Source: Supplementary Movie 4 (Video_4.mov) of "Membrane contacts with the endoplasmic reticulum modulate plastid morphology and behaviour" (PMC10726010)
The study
The authors use time-lapse confocal imaging of stable transgenic Arabidopsis thaliana seedlings to examine how plastids and the endoplasmic reticulum (ER) relate to each other in living cells, including plastid position, movement and shape.

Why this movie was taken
It looks at small chloroplasts in hypocotyl epidermal cells of a double transgenic line. BnCLIP1-eGFP (green) is a putative Brassica napus lipase on the plastid envelope, used as a candidate membrane contact site marker. mRFP-HDEL (red) is retained in the ER lumen. Chlorophyll autofluorescence, false-coloured blue, shows the chloroplast bodies. Overlap of green and red appears yellow, and of red and blue magenta. A grey, transmitted-light-like background is also visible; the paper does not describe it. The bright elongated red to magenta bodies are not identified in the paper. Single panel, about 95 frames; the related figure legend gives a span of 200 s, and the methods give about 1.9 s per frame. No clock is printed. Scale bar 10 µm.

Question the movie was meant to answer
How do individual small chloroplasts behave over time, and what is the spatial relationship between the BnCLIP1-eGFP signal, the chloroplasts and the ER?

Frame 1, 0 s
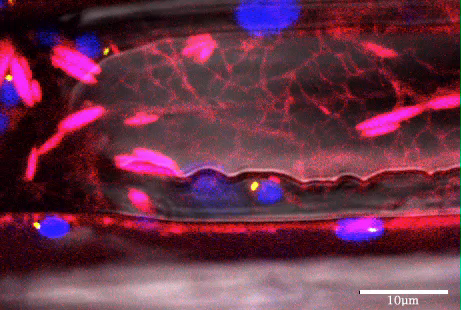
Hypocotyl epidermal cells confine most of their cytoplasm to a thin layer between the wall and a large central vacuole, so plastids and ER are pressed close together. In plants generally, myosin motors on actin drive streaming and ER remodelling in this layer. Membrane contact sites, where the ER and the plastid envelope lie nanometres apart, are thought to let the two exchange lipids, and BnCLIP1, a putative lipase, is a candidate marker for them.

At the start, mRFP-HDEL fills a cortical ER of tubules joined into irregular polygons, and a denser ER-rich strip of cytoplasm follows the lower long wall. The brightest HDEL bodies are probably ER bodies, the rod-shaped ER compartments typical of Arabidopsis and its relatives (PMC3947992); their apparent chlorophyll signal may be bleed-through from intense mRFP.

Several small chloroplasts, about 3–5 µm long, each carry a single compact BnCLIP1 spot at or beside their edge, rather than an evenly labelled envelope, while others show none in this plane. At each clear spot the HDEL channel is about as bright as eGFP, even where little ER surrounds it, so the overlap may partly be bleed-through from intense eGFP. Tubules seen around a spot are the safer sign that ER is near, and even they cannot prove contact at this resolution. The movie will test whether each spot stays with its chloroplast and the ER as they move; one frame cannot.

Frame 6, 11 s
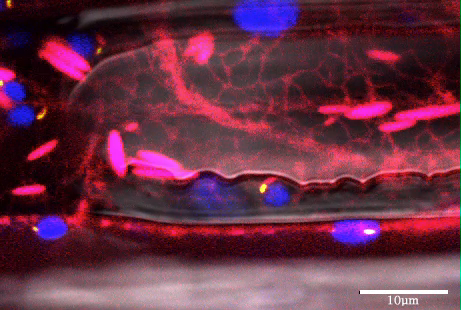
The cytoplasm is streaming fast, yet the small chloroplasts hardly travel, and their BnCLIP1 spots stay with them. One large HDEL-rich body, probably an ER body, runs along the cell at roughly 2–6 µm/s and overtakes a smaller one on the same path, slowing as it nears other bodies. It crosses the curved outline in the transmitted-light background without pausing, and ER extends on both sides, so that outline is probably not the end wall of this cytoplasm but an edge at another depth. The speed suits transport by myosin XI on actin, though actin is not labelled. Over the same seconds, HDEL gathers into a broad, curving ER strand while tubules beside it keep rearranging, so membrane is probably being drawn along a bundled track.

The chloroplast just below the rippled boundary shifts about 1 µm, and its BnCLIP1 spot shifts with it, keeping to the same side; the pair beside the curved outline does likewise. This favours physical attachment, but the displacements are small. Beside a chloroplast beyond the outline, BnCLIP1 appears as a short curved streak, so the label is not always a compact dot. It may sit on a thin envelope extension or a stretched contact.

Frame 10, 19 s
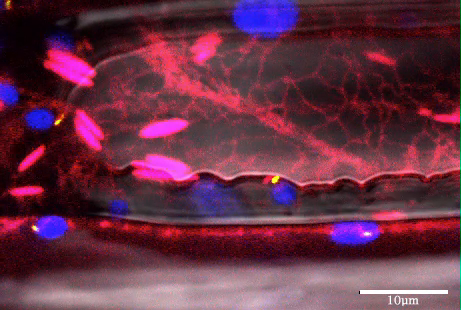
Some small chloroplasts now move farther, and BnCLIP1 stays beside them without always being fixed to one point. Beyond the curved outline, a chloroplast drifts about 2 µm in 8 s while its close neighbour moves the opposite way. Its BnCLIP1 streak travels with it at nearly constant spacing, with HDEL alongside, so a physical link is more likely than chance overlap. Below the rippled boundary, however, the plastid advances nearly 1 µm and the spot swings from its side toward its top after 15 s, so my earlier "same side" no longer holds. The chloroplast may be rolling, or the contact may be sliding over the envelope. Chloroplasts in the lower cytoplasmic strip stay put, as do their spots.

Two probable ER bodies run along the curved outline at about 1.4 µm/s, then slow side by side, while a larger one swings from upright to nearly lengthwise as it advances. The broad ER strand straightens, as if under tension from actomyosin.

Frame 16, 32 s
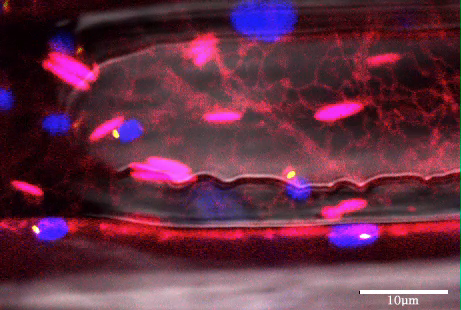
Near the curved outline, a streaming chloroplast keeps its BnCLIP1 spot through a fast move and a turn, the best evidence so far for attachment. It comes into focus at 21 s; it may be the dim chloroplast last seen below the rippled boundary, which would mean roughly 3 µm/s. It then slows beside two probable ER bodies. As its long axis swings from upright toward the cell's length, the spot turns with it, staying at the same trailing pole, so here the contact looks anchored rather than sliding. HDEL around this spot is faint, so the label does not need a thick ER strand. The chloroplast at the rippled boundary also advances, by nearly 2 µm up to 25 s, and its spot makes the same move before both stop.

The two ER bodies part after 23 s: one stays near the chloroplast while the other runs along the cell at 2–3 µm/s, behind the larger body, which speeds up to about 3 µm/s. Chloroplast and ER bodies are therefore probably not firmly coupled. The broad ER strand bends and disperses, which weakens my tension reading.

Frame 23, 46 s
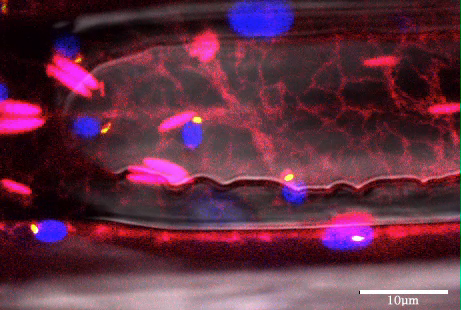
A chloroplast near the curved outline moves about 7 µm farther along the cell with its BnCLIP1 spot and one probable ER body. All three stall at 36–38 s and then restart together at roughly 0.7 µm/s, so my claim that chloroplast and ER bodies are probably not firmly coupled was too strong for this pair. The spot stays between them. From 42 s it pulls ahead as the chloroplast swings upright, ending at the chloroplast's upper pole beside a lengthwise HDEL strand. The plastid looks towed by its contact, with myosin-driven ER probably supplying the force, but the spot sliding over the envelope, or both organelles riding one stream, would look similar.

Behind it, the neighbouring chloroplast jumps about 2 µm and then slows, its BnCLIP1 streak keeping a nearly constant lead, which again favours a physical link. Stationary chloroplasts keep their spots while two other ER bodies run off along the cell and the broad ER strand reforms, so local streaming does not strip the label away.

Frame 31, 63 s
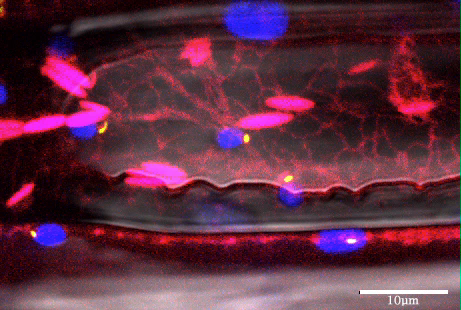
The chloroplast farther along the cell turns about a quarter-circle and keeps BnCLIP1 at the same pole, which ends up leading. It barely travels until 55 s, jumps about 2 µm by 57 s as two probable ER bodies approach at 3–4 µm/s, then slows as they overtake. This suits a plastid pulled from an anchored contact, but being swept along in the same stream would look similar.

Its former ER-body companion passes the spot at 48 s and runs off, so their joint restart was probably temporary co-transport rather than stable coupling.

The chloroplast at the curved outline hardly moves while ER bodies stream across it, and its BnCLIP1 streak stays just off the chlorophyll edge, curving slightly more. Something holds both in place, perhaps an envelope extension bound to slower cortical ER. In the lower strip, a large HDEL mass leaves a chloroplast by 48 s without displacing its spot. BnCLIP1 therefore does not depend on bulky passing ER. Farther along the cell, a dense ER tangle forms, showing how quickly the network remodels.

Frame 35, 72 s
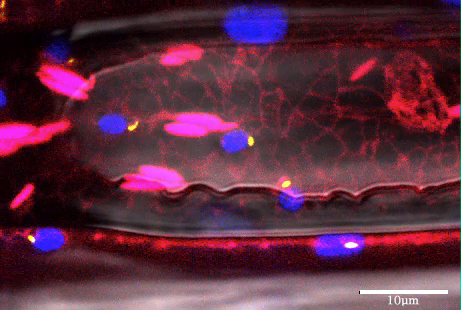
The chloroplast at the curved outline, held nearly still until about 65 s, breaks free and is carried along the cell with its BnCLIP1 streak in front. A pair of probable ER bodies slides past it by 67 s and runs ahead at about 1.5 µm/s; the chloroplast then speeds up to roughly 1 µm/s. The gap to the streak hardly changes, which strengthens the case for a physical link, and by 72 s a thin HDEL strand lies ahead of the streak. Towing through this contact is possible, but following the same stream would look alike. Whatever held this plastid was therefore temporary.

The inner chloroplast barely advances, keeping its spot at the leading pole, while the two ER bodies that overtook it run off at 2–3 µm/s. They cross the dense ER tangle, which stays in place and opens into loops, so transport differs sharply among neighbouring tracks.

The BnCLIP1 spot of the dim chloroplast beyond the outline, which was nearly lost at 63–65 s, is clear again by 69 s. It was there earlier in the movie, so it has probably returned to focus rather than newly formed, and unlabelled plastids may simply have spots out of plane.

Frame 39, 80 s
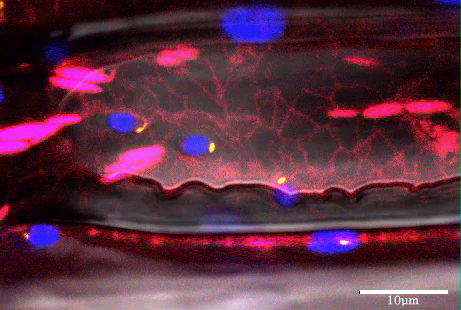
The inner chloroplast reverses, which weakens my towing idea. It creeps back toward the curved outline from 74 s, covering about 4 µm at up to 0.7 µm/s, yet BnCLIP1 stays on the pole facing away from the outline, so the spot that led now trails. Attachment looks firm, but here the contact is being carried or dragged rather than pulling. Two probable ER bodies pass within a micrometre or so in the opposite direction, speeding from about 1.6 µm/s to over 3 µm/s. Neighbouring tracks therefore probably run in opposite directions, and one shared stream cannot explain both movements.

The chloroplast behind it advances about 2 µm until 76 s and then stalls, with its BnCLIP1 streak still ahead. By 80 s a thin HDEL loop curves from the plastid to the streak, consistent with ER wrapping a contact or envelope extension.

The dense ER tangle, which I said stayed in place, narrows and streams away along the cell.

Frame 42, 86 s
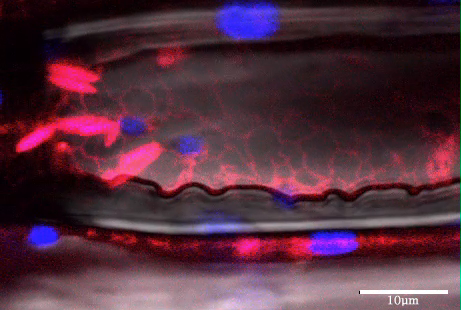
The BnCLIP1 contacts probably have not dissolved. Every spot fades together between 82 and 86 s, including the one in the separate lower cytoplasmic strip. Over the same seconds the fine cortical ER blurs out and both travelling chloroplasts dim, so a focal shift explains the loss better than detachment; this frame therefore cannot test the label.

The organelles keep moving. A probable ER body crosses the curved outline at about 1.2 µm/s by 82 s, then slows as its tip reaches the trailing chloroplast. The tip bends sharply while another body closes up behind, showing that these compartments are flexible. That chloroplast then advances about 1 µm between 84 and 86 s, perhaps pushed by the body, although shared cytoplasmic flow would look similar. The inner chloroplast backs up about 1.5 µm until 82 s, then stalls and edges forward, so its reversal was brief.

Farther along, a train of three ER bodies runs off at up to 3 µm/s, past a dense HDEL mass that stays near the rippled boundary. Fast and slow ER thus still coexist within micrometres.

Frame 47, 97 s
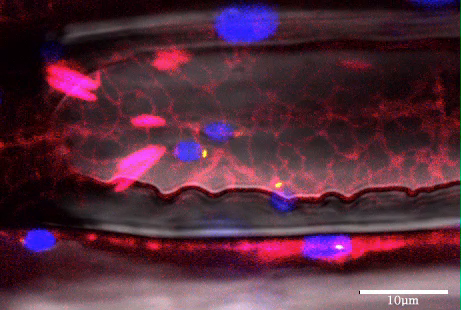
The focal-shift reading holds: BnCLIP1 spots return from 88 s where they were lost, at the inner chloroplast's pole facing away from the curved outline and above the chloroplast at the rippled boundary. The spot in the separate lower strip is also bright again by 97 s, so the contacts had probably not dissolved.

The trailing chloroplast travels nearly 10 µm along the cell and overtakes the inner one, which hardly moves. An ER body, or two end to end, slides across it and accelerates to about 6 µm/s, near the limit for Arabidopsis myosin XI, one of which drives actin at about 5 µm/s in vitro (PMC8873201). The chloroplast peaks near 1.7 µm/s during the pass, slows, then resumes about 1 µm/s with no body beside it. A push may have helped, but cannot explain the whole journey. By 95 s its faint BnCLIP1 streak is again visible in front, fitting either towing or co-streaming.

Another ER body crosses the outline at about 5 µm/s while the large ones there stay parked, so motor engagement or anchoring probably differs from body to body.

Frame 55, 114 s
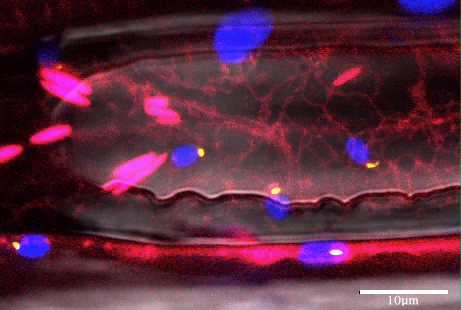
The former trailing chloroplast now makes its longest run, about 16 µm, with its BnCLIP1 streak ahead or obliquely ahead wherever it can be resolved. That makes chance overlap very unlikely. A probable ER body shoots past by 99 s at about 6 µm/s, but the chloroplast reaches only about 1.4 µm/s, between 99 and 105 s, once the body has gone ahead, so pushing cannot drive this run. It slows from 105 to 112 s, then speeds up again while turning upright, and the streak shifts to its lower leading pole beside thin HDEL. Towing and co-streaming both still fit.

The inner chloroplast's BnCLIP1 faces the same way along the cell, yet it stays put. A contact facing the direction of travel is therefore not enough to move a plastid; active myosin or a local anchor probably decides.

ER strands cross near it by 103 s and disperse; by 112 s a new diagonal strand spans the cortex. A parked cluster of ER bodies elongates, then sets off beside it at about 1.5 µm/s, as if a newly active track had recruited it.

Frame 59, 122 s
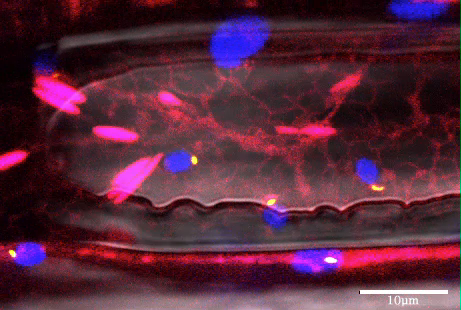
The far-travelled chloroplast ends its run although its BnCLIP1 streak is still at the leading pole. It advances at about 0.7 µm/s until 116 s, slows, then from 118 s drifts back roughly 0.3–0.4 µm, so the streak now trails, still at the same pole. Attachment again looks stable, while the contact's position does not set direction, though this backward step is small.

ER bodies split up along the broad diagonal strand. My "cluster" probably held three: they bunch by 116 s, then two run on at 2–3 µm/s and string out end to end, while the third lags and backs up after 120 s. Another body crosses the curved outline at over 1 µm/s and stops almost dead at 120 s. Motor engagement probably switches within seconds. An ER strand now reaches a parked body without moving it, so a nearby track may not suffice.

In the lower strip, HDEL-rich material clears away while the chloroplast keeps its BnCLIP1 spot.

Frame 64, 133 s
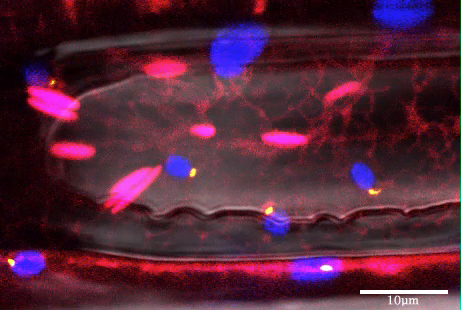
The ER bodies change drive again while the chloroplasts idle. One near the curved outline creeps until 124 s, then runs along the broad HDEL strand, reaching about 3 µm/s after 128 s. The small body that lagged swings upright, drops onto the same path by 128 s and lines up behind it, then almost stops after 131 s as the larger one runs on. Neighbours on one path thus move independently, so motor engagement, rather than bulk flow alone, probably sets their speed. Another large body stays parked although the strand bends up to it by 128 s. The strand thins out by 133 s, partly because the plane shifts.

The runner passes within a few micrometres of the inner chloroplast without carrying it along. That plastid turns about 30°, almost all of it between 128 and 131 s: its body lifts about 0.7 µm while BnCLIP1 stays on the same pole at an unchanged distance, as expected for an anchored contact. The far chloroplast is also nearly still, with its streak at the same pole. Beyond the outline, a spot sharpens beside the dim chloroplast, again probably entering focus.

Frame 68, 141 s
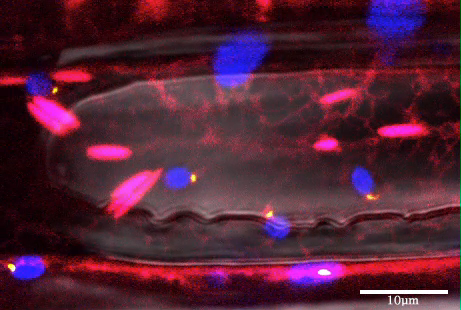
ER bodies trade fast and slow phases on the same path, strengthening the case for motor engagement that switches body by body. The small one that had almost stopped starts again after 135 s, sprints at 3–3.6 µm/s until 139 s, then nearly stops. Over the same seconds the larger body ahead slows from about 3.4 to 0.5 µm/s. A third creeps in from the curved outline in fits below 1 µm/s. Just beyond the bright cell's upper edge, two bodies run the opposite way at 4–5 µm/s; the second brakes sharply beside the dim chloroplast after 139 s. That plastid and its BnCLIP1 spot stay together, shifting only with slight whole-field drift.

The inner chloroplast pivots back by 135 s, undoing the turn it had just made: its body swings 0.5–0.8 µm while its spot shifts 0.3 µm at most. The pivot therefore lies near the contact, which might be held by ER, although HDEL there is faint and rolling of the plastid would look similar. The far chloroplast keeps its streak at the same pole.

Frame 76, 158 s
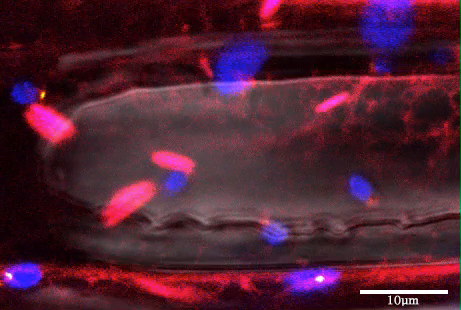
The inner chloroplast does not stay pinned at its contact. From 143 to 152 s the plastid creeps 1–2 µm forward and toward the upper edge, with BnCLIP1 swinging to the front, consistent with a gentle tow. It then slips back about 1.3 µm as a probable ER body closes in. That body advanced in fits, from almost still to about 1 µm/s, and stops, tilted, against the plastid by 158 s. It may have nudged the chloroplast aside, or both share a local flow.

BnCLIP1 lies at the body's edge at 156 s and is hidden by 158 s, but other spots dim too, so the plane has probably shifted again.

Farther along, the small ER body rests until 143 s, then covers about 12 µm by 147 s, catching the larger one, which is moving below 1 µm/s, and leaves first. Overtaking again favours independent motor engagement. Beyond the curved outline, a body slides over the dim chloroplast without stripping its spot; plastid and spot later shift about 1 µm together.

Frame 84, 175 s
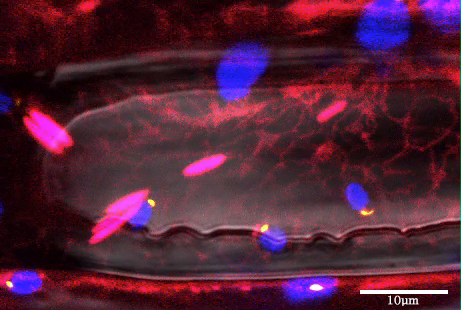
The inner chloroplast and the probable ER body resting against it part in opposite directions, and BnCLIP1 goes with the chloroplast. The spot returns by 160 s along with others, so its loss was focal, and it sits between the two organelles until 168 s. By 173 s the ER body has pivoted and set off along the cell, reaching about 0.8 µm/s. The plastid backs toward the curved outline and the rippled boundary, about 3 µm by 173 s and 4 µm by 175 s, at up to about 0.8 µm/s with its spot trailing. The label therefore belongs to the plastid or a contact it carries, not to the adjoining ER body. My nudge idea cannot explain this retreat, nor can one shared flow; separate actomyosin tracks probably can.

Beyond the outline, the dim chloroplast likewise leaves a parked ER body, its spot following. The far plastid stays put with a curved BnCLIP1 streak at its pole.

HDEL gathers into a broad strand by 168 s, then shifts toward the cell's upper edge. A small ER body amid it hardly moves, so surrounding ER remodelling need not carry such bodies along.

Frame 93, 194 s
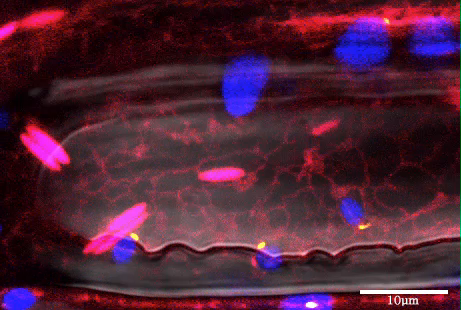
The inner chloroplast finishes its retreat about 3.5 µm further back, slipping past a parked pair of probable ER bodies at 0.2–0.5 µm/s and stopping by 185 s. BnCLIP1 moves almost the same distance and stays at the trailing pole, which ends up against the ER bodies. It did not switch to those bodies, which again favours a contact carried by the plastid. The plastid then regains under 1 µm, once whole-field drift is discounted.

The ER body that had just set off along the cell idles until 185 s, then creeps about 2 µm onward while turning lengthwise, so its drive was brief.

The far chloroplast stays put with its BnCLIP1 streak at the lower pole. A thick HDEL strand reaches the opposite pole by 187 s, yet no label appears there, so ER proximity alone does not seem to recruit it. In the adjoining upper tissue, a BnCLIP1 spot comes into view by 181 s and follows a larger chloroplast. The fine ER polygons at 194 s partly reflect a new plane.

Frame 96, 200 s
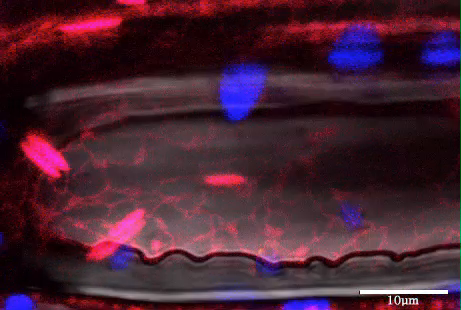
The inner and far chloroplasts end the movie almost idle, and the BnCLIP1 spots keep their places beside them until 198 s. By 200 s the spots still in view have faded, while chlorophyll, probable ER bodies and fine ER dim across much of the cell, so another focal shift is likelier than detachment. In the upper tissue, two larger chloroplasts separate by roughly 1.5 µm, and a spot follows one at nearly constant spacing until it fades.

Above the cell, a probable ER body runs along an HDEL-rich strand toward the curved-outline side, at perhaps 5 µm/s if the body seen at 196 s is the same one, then at about 2 µm/s. Those inside barely move beyond whole-field drift, so rapid transport, probably myosin-driven, remains local.

Overall, BnCLIP1 persistently marks a local site on or tethered to small chloroplasts, usually near ER. The movie supports stable association, but cannot prove membrane contact or show that it pulls plastids.

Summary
These hypocotyl epidermal cells hold plastids and ER in thin cytoplasm around a large vacuole. In plants generally, myosin on actin drives such traffic; neither is labelled here. HDEL-marked ER switched between polygons and broad strands within seconds, while probable ER bodies stopped, started and overtook one another at up to about 6 µm/s. Plastids and ER bodies crossed the curved outline in the transmitted-light background freely, so it is probably an edge at another depth, not the end of their cytoplasm.

Small chloroplasts moved more slowly and intermittently. One came into focus near the outline at 21 s, ran about 7 µm by 46 s, turned by 63 s, reversed at 74–82 s, pivoted one way and back at 128–135 s and retreated at 168–185 s. Another was held until about 65 s, was overtaken by ER bodies, passed the first chloroplast by 97 s, ran about 16 µm by 114 s and then idled. Others moved a few micrometres at most.

Through most of this, each tracked plastid kept one BnCLIP1 spot or streak beside it. Spots faded together at 82–86 s and 200 s, most likely from focal shifts; they returned after the first.

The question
The movie answers this partly. Small chloroplasts behave individually: some idle while neighbours travel, turn or reverse. BnCLIP1 is a local spot or streak at or just off the chlorophyll edge, not an even envelope label, and it accompanies its chloroplast (0, 46, 97 and 141 s); on the inner plastid it stayed nearly 2 µm from the plastid's centre through turns, reversals and retreat. When plastid and ER body separated at 168–175 s, it went with the plastid. Its position can shift around the edge (19 s).

HDEL often overlaps or adjoins the label, but surrounding ER is sometimes faint (32, 141 s). Red signal repeats the spots even there, so some overlap could be bleed-through from bright eGFP. ER is therefore usually close, yet light microscopy in a shifting focal plane cannot prove membrane contact, and towing remains undemonstrated.

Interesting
1. BnCLIP1 may mark a specialised plastid pole or extension tip. One spot or streak per plastid persisted while leading and trailing, and a thick ER strand at the opposite pole recruited no label by 187 s. In another movie of the study, a bright BnCLIP1 spot sits at the end of a thin labelled tubule several micrometres from its plastid, so streaks lying off the chlorophyll edge may be short envelope extensions. Persistence is well supported, specialisation only a guess. Volumetric imaging with an inner-envelope marker, plus photobleaching, would test it.

2. The contact may tether more than tow. A chloroplast pivoted near its spot at 128–135 s, and chloroplasts also moved with the spot trailing. Confidence is low. Optical trapping, or tracking with labelled actin and in myosin XI mutants, could separate tether, tow and shared flow.

3. Probable ER bodies may switch motor engagement individually. Neighbours on one path changed speed independently at 122–147 s. An Arabidopsis myosin XI is known to be slowed by its own tail when not bound to cargo (PMC8873201), one way such switching could work. The behaviour is clear; its cause and their identity are less so. ER-body markers such as PYK10, spectral separation from chlorophyll, and actin and myosin imaging would help.

